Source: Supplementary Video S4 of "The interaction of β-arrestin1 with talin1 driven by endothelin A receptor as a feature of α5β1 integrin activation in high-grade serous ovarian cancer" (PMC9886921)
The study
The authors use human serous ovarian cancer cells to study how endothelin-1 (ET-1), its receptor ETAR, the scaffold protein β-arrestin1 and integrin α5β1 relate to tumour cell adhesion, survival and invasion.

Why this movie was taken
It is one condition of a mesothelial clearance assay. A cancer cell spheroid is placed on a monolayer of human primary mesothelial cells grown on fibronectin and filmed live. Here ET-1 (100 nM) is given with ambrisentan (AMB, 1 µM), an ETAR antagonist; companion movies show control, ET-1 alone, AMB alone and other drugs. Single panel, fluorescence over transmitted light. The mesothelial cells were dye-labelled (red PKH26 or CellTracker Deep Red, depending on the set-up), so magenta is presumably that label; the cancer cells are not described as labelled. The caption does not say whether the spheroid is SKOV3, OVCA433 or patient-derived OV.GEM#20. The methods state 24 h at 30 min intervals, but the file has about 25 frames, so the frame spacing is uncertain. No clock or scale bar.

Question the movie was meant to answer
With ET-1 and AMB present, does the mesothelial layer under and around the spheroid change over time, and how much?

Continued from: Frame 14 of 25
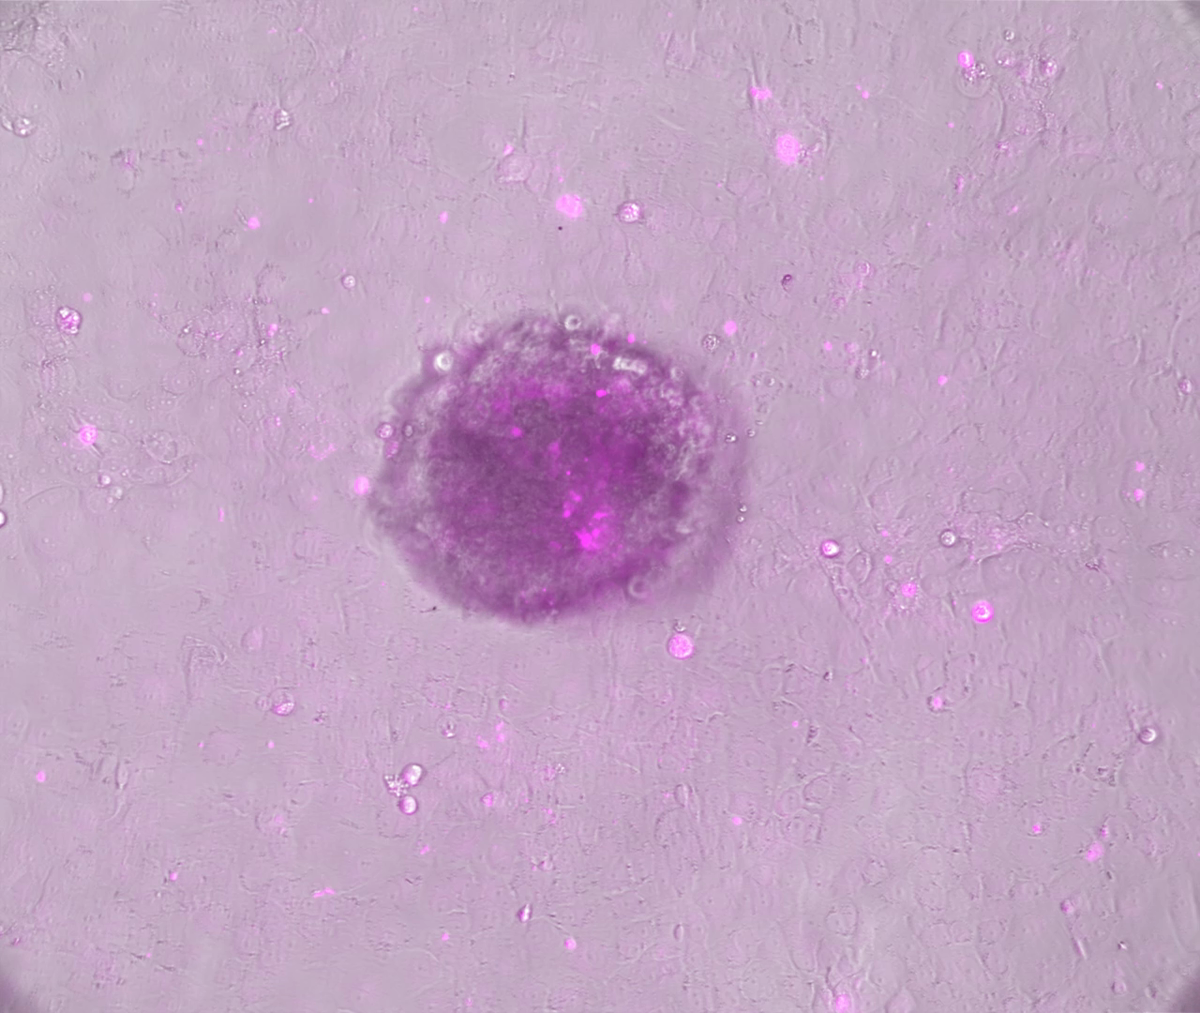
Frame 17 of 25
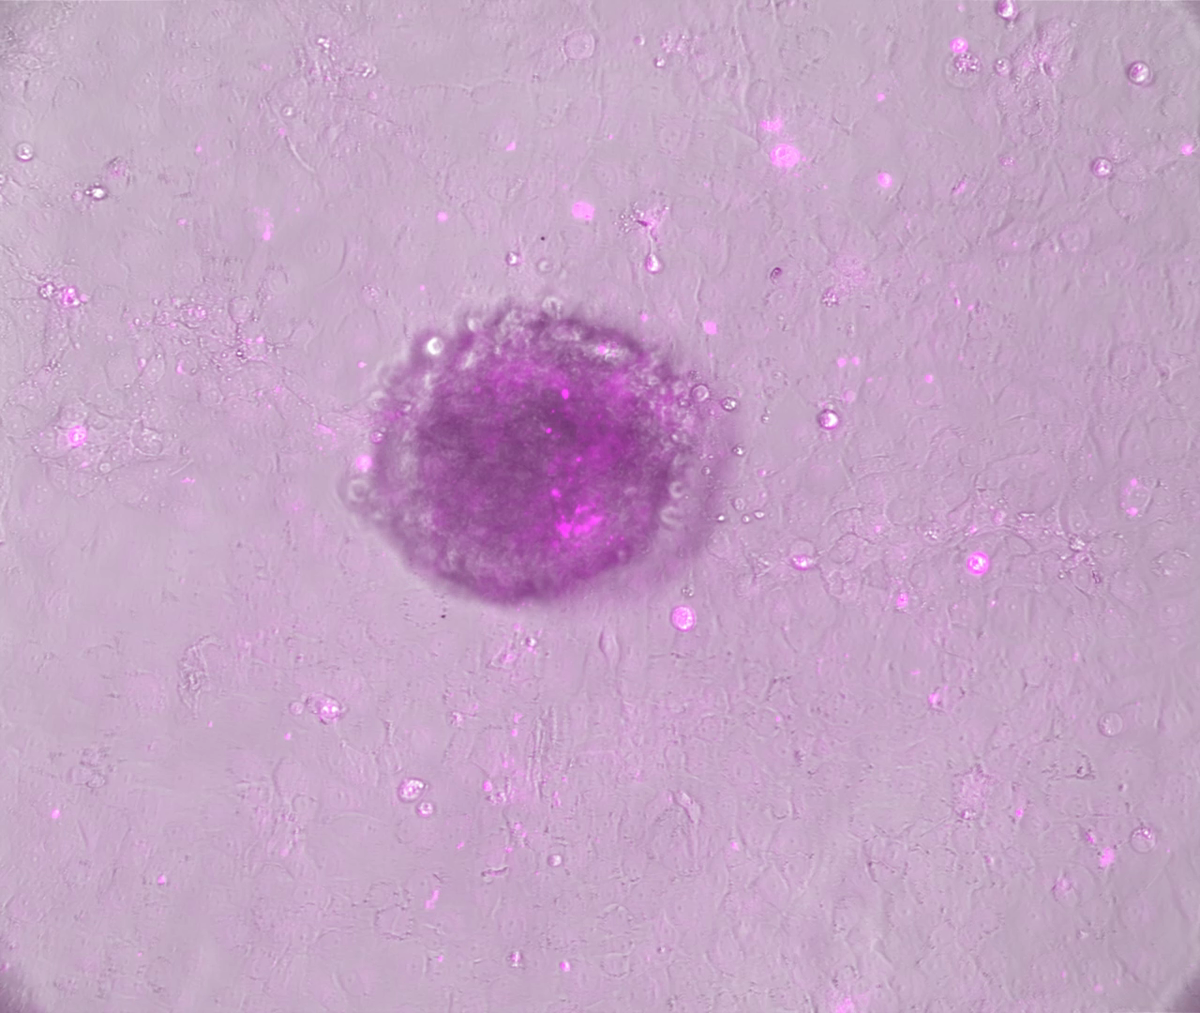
The hole beneath the spheroid is enlarging, so the mesothelium is now being cleared under the tumour. Over three steps it grows from under 1% to about 4% of the footprint; its floor shows no cell rings, only one or two bright specks, and crowded label borders it on two sides. Mesothelial cells have probably been pulled to its edge, and some specks could be fragments of cells that were torn or died.

The tumour shifts by about 6% of its width relative to distant cells and stays thick, with no spreading front. The labelled sheet beneath again moves with it, so traction rather than free sliding explains the motion. Around the spheroid, however, flattened cells still run up to the visible rim, so the opening remains hidden inside the footprint.

The bright cluster near the centre breaks into smaller pieces while keeping its place in the sheet. The round granular cell stays beside the trailing rim, and a second labelled cell on that flank moves inward while flattening. More small round bodies stand free along the upper trailing flank, probably loosely held cells or blebs being shed. The refractile cell above becomes a cluster, then a branched granular body and a tethered teardrop, from division or fragmentation. One of the distant paired cells turns granular while the other shrinks, favouring degeneration.

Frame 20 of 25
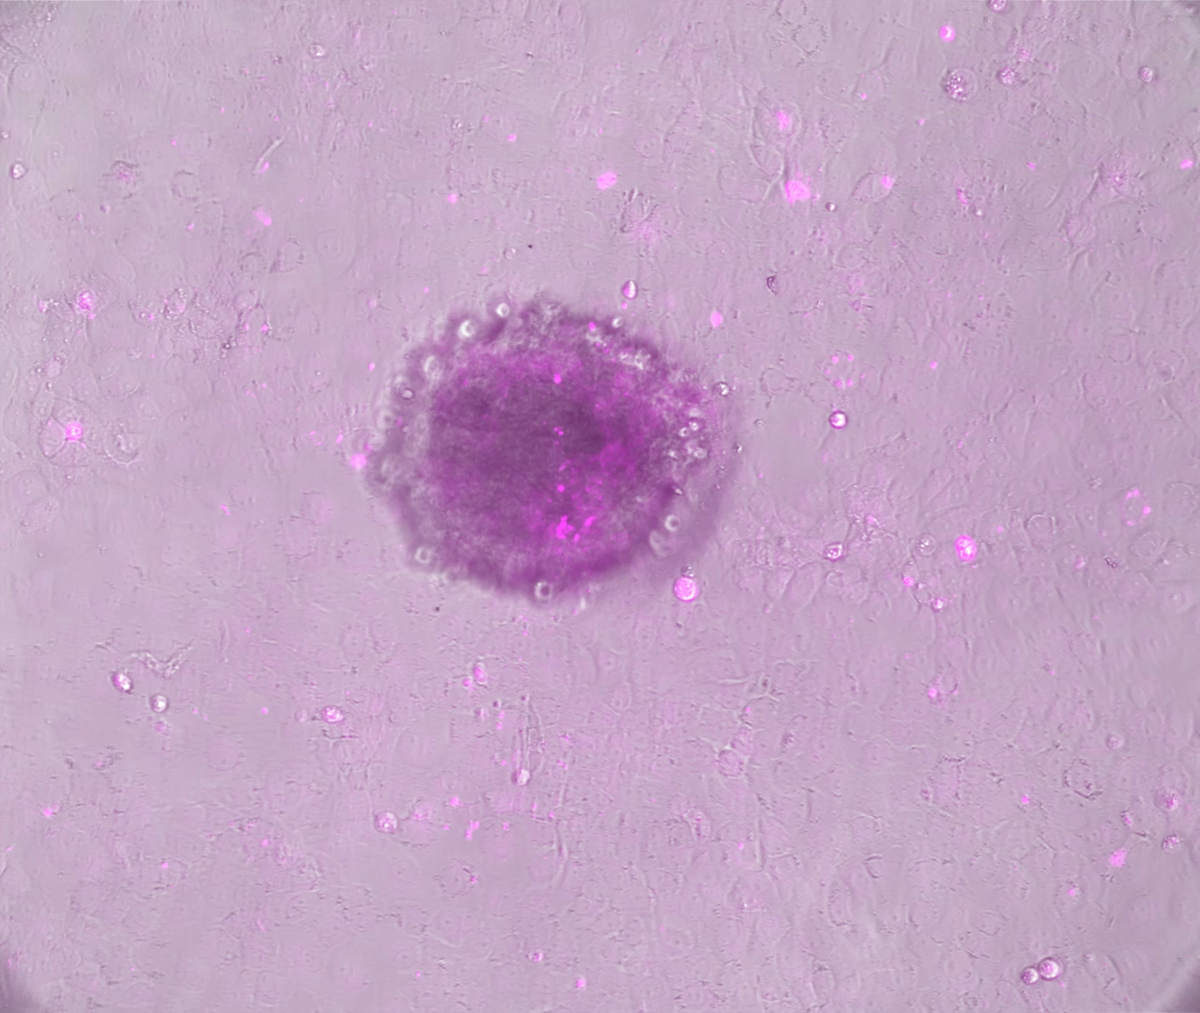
Clearance continues beneath the spheroid: the label-free hole widens from about 4% to 7% of the footprint and becomes sharply edged. A bright band of crowded mesothelial label lines one side of it, as if cells displaced from the centre are stacking there. Its floor still holds a few bright specks but no cell rings.

The spheroid has almost stopped shifting and turns slightly in place. Rim bodies move the same way round its edge (leading flank up, top across, trailing side down), by about 10° in three steps, and the labelled sheet under it turns with them by about 8°. A shared turn means the two remain coupled, so this is the tumour twisting the attached sheet, not rolling on a weak grip. The footprint has contracted to about 84% of its starting area, which could add inward traction on the cells beneath.

Outside the footprint, the sheet still meets the rim. The round granular cell reaches it, and the teardrop moves close while its branched partner flattens. A smooth patch beside the trailing flank could be a very flat cell or a small gap, but no cells pile up around it. Round pairs appearing suddenly far away could be divisions or floating cells. Late clearance with ET-1 and ambrisentan present means the blockade restrains this process incompletely, if it restrains it at all.

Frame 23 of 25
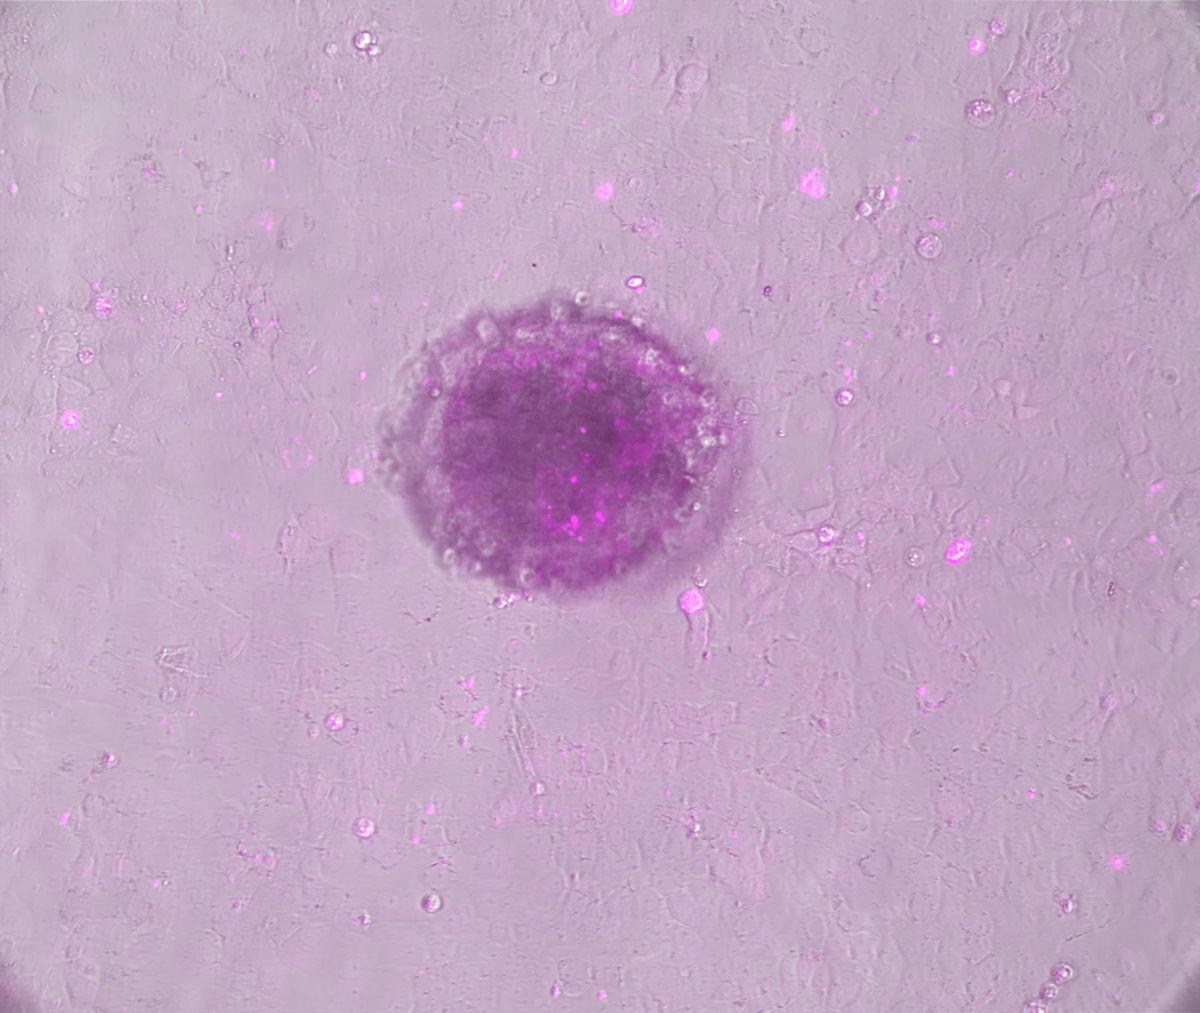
The hole beneath the spheroid reaches its greatest measured extent, about 8% of the footprint, and then changes shape rather than widening evenly. It becomes lobed, and a second small label-free patch opens beside it across a strip of crowded cells, so clearance is now spreading by neighbouring openings. Crowded mesothelial label still arcs around them, while cells persist under the rest of the tumour.

The spheroid's turn fades, and it slips back toward its former trailing flank by only about 3% of its width, keeping its compacted footprint. The labelled spots beneath shift with it, as expected while tumour and sheet remain attached. On the other flank, a labelled cell that touched the rim stays behind as the tumour withdraws, and no torn edge shows there, so the coupling does not extend far beyond the footprint.

The granular cell at the trailing rim becomes angular with a thin process pointing away, so it is probably attaching, migrating or retracting. A pale, thin-edged body beside that rim could be a bleb or an early spreading cell. The smooth patch nearby has not become a defined hole. Far away, a round pair becomes a granular chain, favouring fragmentation.

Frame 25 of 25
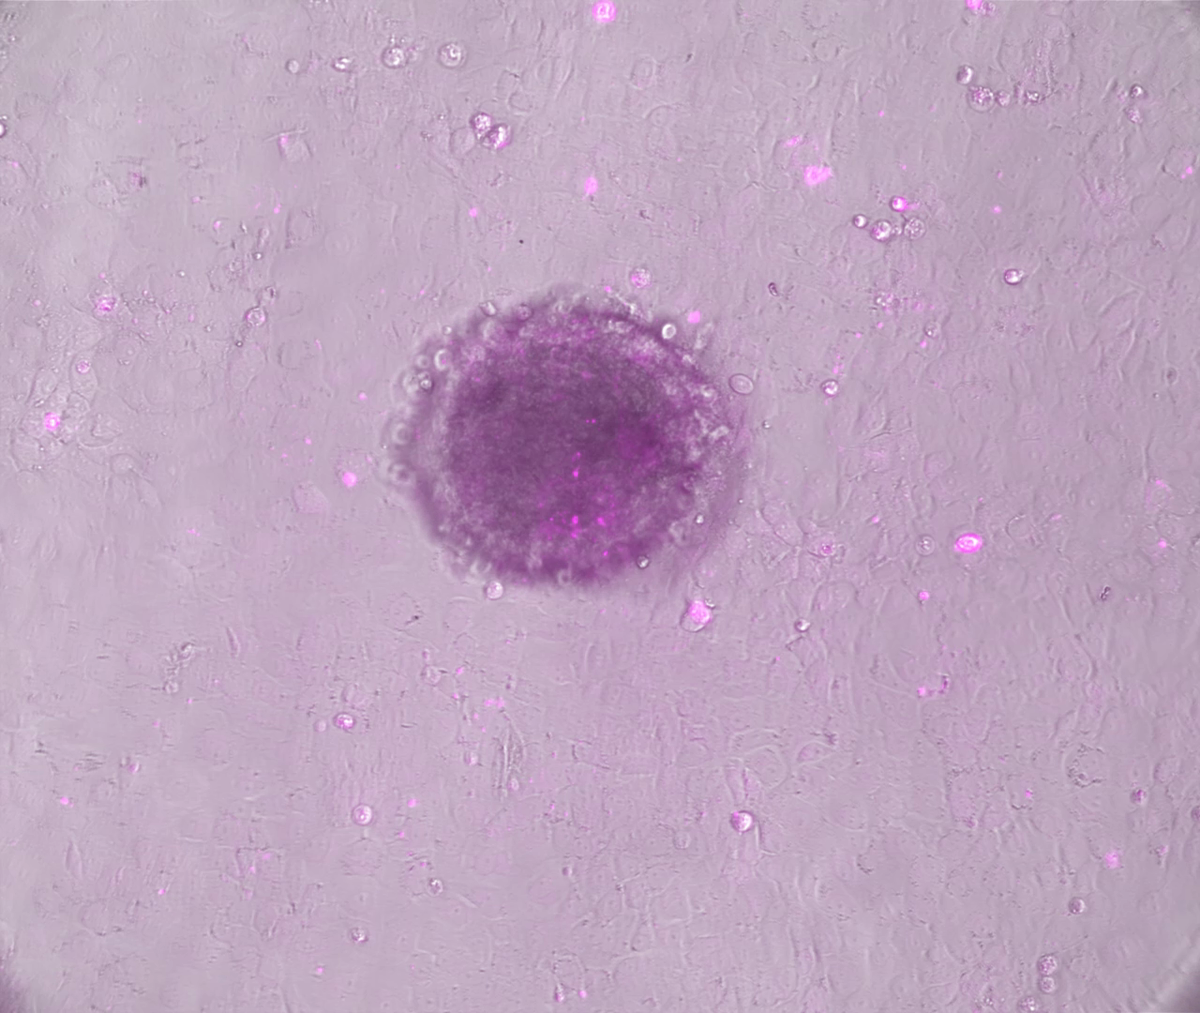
The movie ends with the mesothelium partly cleared beneath the spheroid and still continuous around it. The lobed hole and its small neighbour remain under the tumour, edged by crowded label, while cell-like signal persists under most of the rest. The label weakens across the whole field in these last frames, by about 17%, so the hole looks smaller and less distinct; that is probably bleaching or exposure, and closure cannot be inferred.

The tumour barely shifts. Its footprint is now about 18% smaller than at the start, with no spreading front, so it has compacted while pulling on the sheet. Flattened cells, including a branched one beside the trailing rim, remain in place. The smooth patch there persists without a torn or piled-up edge, so a very flat cell is likelier than a growing gap.

The pale body at that rim becomes a distinct oval rather than spreading, favouring a bleb or loosely held cell. The granular cell below loses its process and rounds beside a clear bulge, so blebbing or detachment is possible. Round cells gather far away, suggesting scattered turnover or floating cells.

Over the whole movie, clearance is late and partial rather than absent. Ambrisentan may have limited it, but it did not prevent the spheroid from gripping the sheet and opening it.

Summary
In this assay, ovarian cancer spheroids grip matrix beneath mesothelial cells and, in other work, use integrins and actomyosin traction to push them aside. ET-1 should promote this through ETAR and β-arrestin1; ambrisentan should limit it.

At frame 1, labelled mesothelial rings run evenly around and beneath the spheroid. Through frames 2–5 the spheroid shifts and turns while the cells beneath it stay put. Over frames 4–8 those cells gather into a ridge, and a small gap beside it opens and largely closes by frame 9. From about frame 7 the sheet under the tumour turns and travels with it, so a grip has formed; between frames 9 and 17 it covers about four-fifths of the spheroid's displacement while distant cells barely move. A lasting hole starts as a cell-sized spot around frames 12–14 and reaches about 8% of the footprint at frames 21–22. Meanwhile the spheroid compacts by about 18% in area without a spreading front. Flattened cells around it stay in contact with its rim throughout.

Frame spacing is uncertain: 25 frames span about 12 h at 30 min intervals, or 24 h at hourly intervals. Hourly is perhaps likelier, since the control movie holds 46 distinct time points, close to 24 h at 30 min.

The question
Yes, the sheet changes, but late and only beneath the spheroid. The label-free hole covers about 1% of the footprint at frame 14, 4% at frame 17, 7% at frame 20 and 8% at frames 21–22. Around the spheroid I see no clearance. Label falls across the field in frames 24–25, so the smaller hole there cannot be read as closure.

In the companion movies, the control already has a gap of about 3% that grows to about 9% with further holes. With ET-1 alone a gap of about 1% reaches about 12% by mid-movie, and by the end the cleared zone appears to fill nearly the whole footprint. With ambrisentan alone I find no sharp-edged hole. This movie therefore lies between ambrisentan alone and ET-1 alone, consistent with ambrisentan curbing the ET-1 effect without abolishing clearance. There is one spheroid per condition, spheroids differ in size and starting gaps, and dye contrast differs, so this is a pattern, not a test. Mesothelial cells also carry ETA and ETB receptors [PMC8672058], so the drug may act on either cell type and ETB signalling could remain.

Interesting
1. *The sheet becomes mechanically coupled to the spheroid.* At frames 3–5 the spheroid turns alone; at frames 7–8 and 19–21 the mesothelium beneath turns with it. Confidence: fairly high for the shared motion, moderate for integrin grip as the cause. Test: traction force microscopy with α5β1 blockade.

2. *Labelled bodies beneath the spheroid break up near the growing hole.* Compact at frame 1 and branched at frame 12, they are small, dimmer spots by frames 20–25. Mesothelial cells might be torn, dying or engulfed; bleaching and focus contribute. Confidence: moderate for the change, low for the cause. Test: confocal stacks with separately labelled cancer cells and a caspase reporter.

3. *A round labelled cell stays near the moving spheroid.* It approaches by frame 6, follows during frames 14–17, nearly touches at frames 19–20 and is still beside the rim at frame 25. It could be tethered, attracted or carried. Confidence: moderate for the association, low for attraction. Test: track many such cells against distant ones.

4. *Round, refractile bodies become more numerous far away from about frame 13.* They could be shed cancer cells, dividing cells or detaching mesothelial cells, and focus affects how many are seen. Confidence: low to moderate. Test: calretinin and EPCAM staining, death and mitosis markers, and a spheroid-free control.

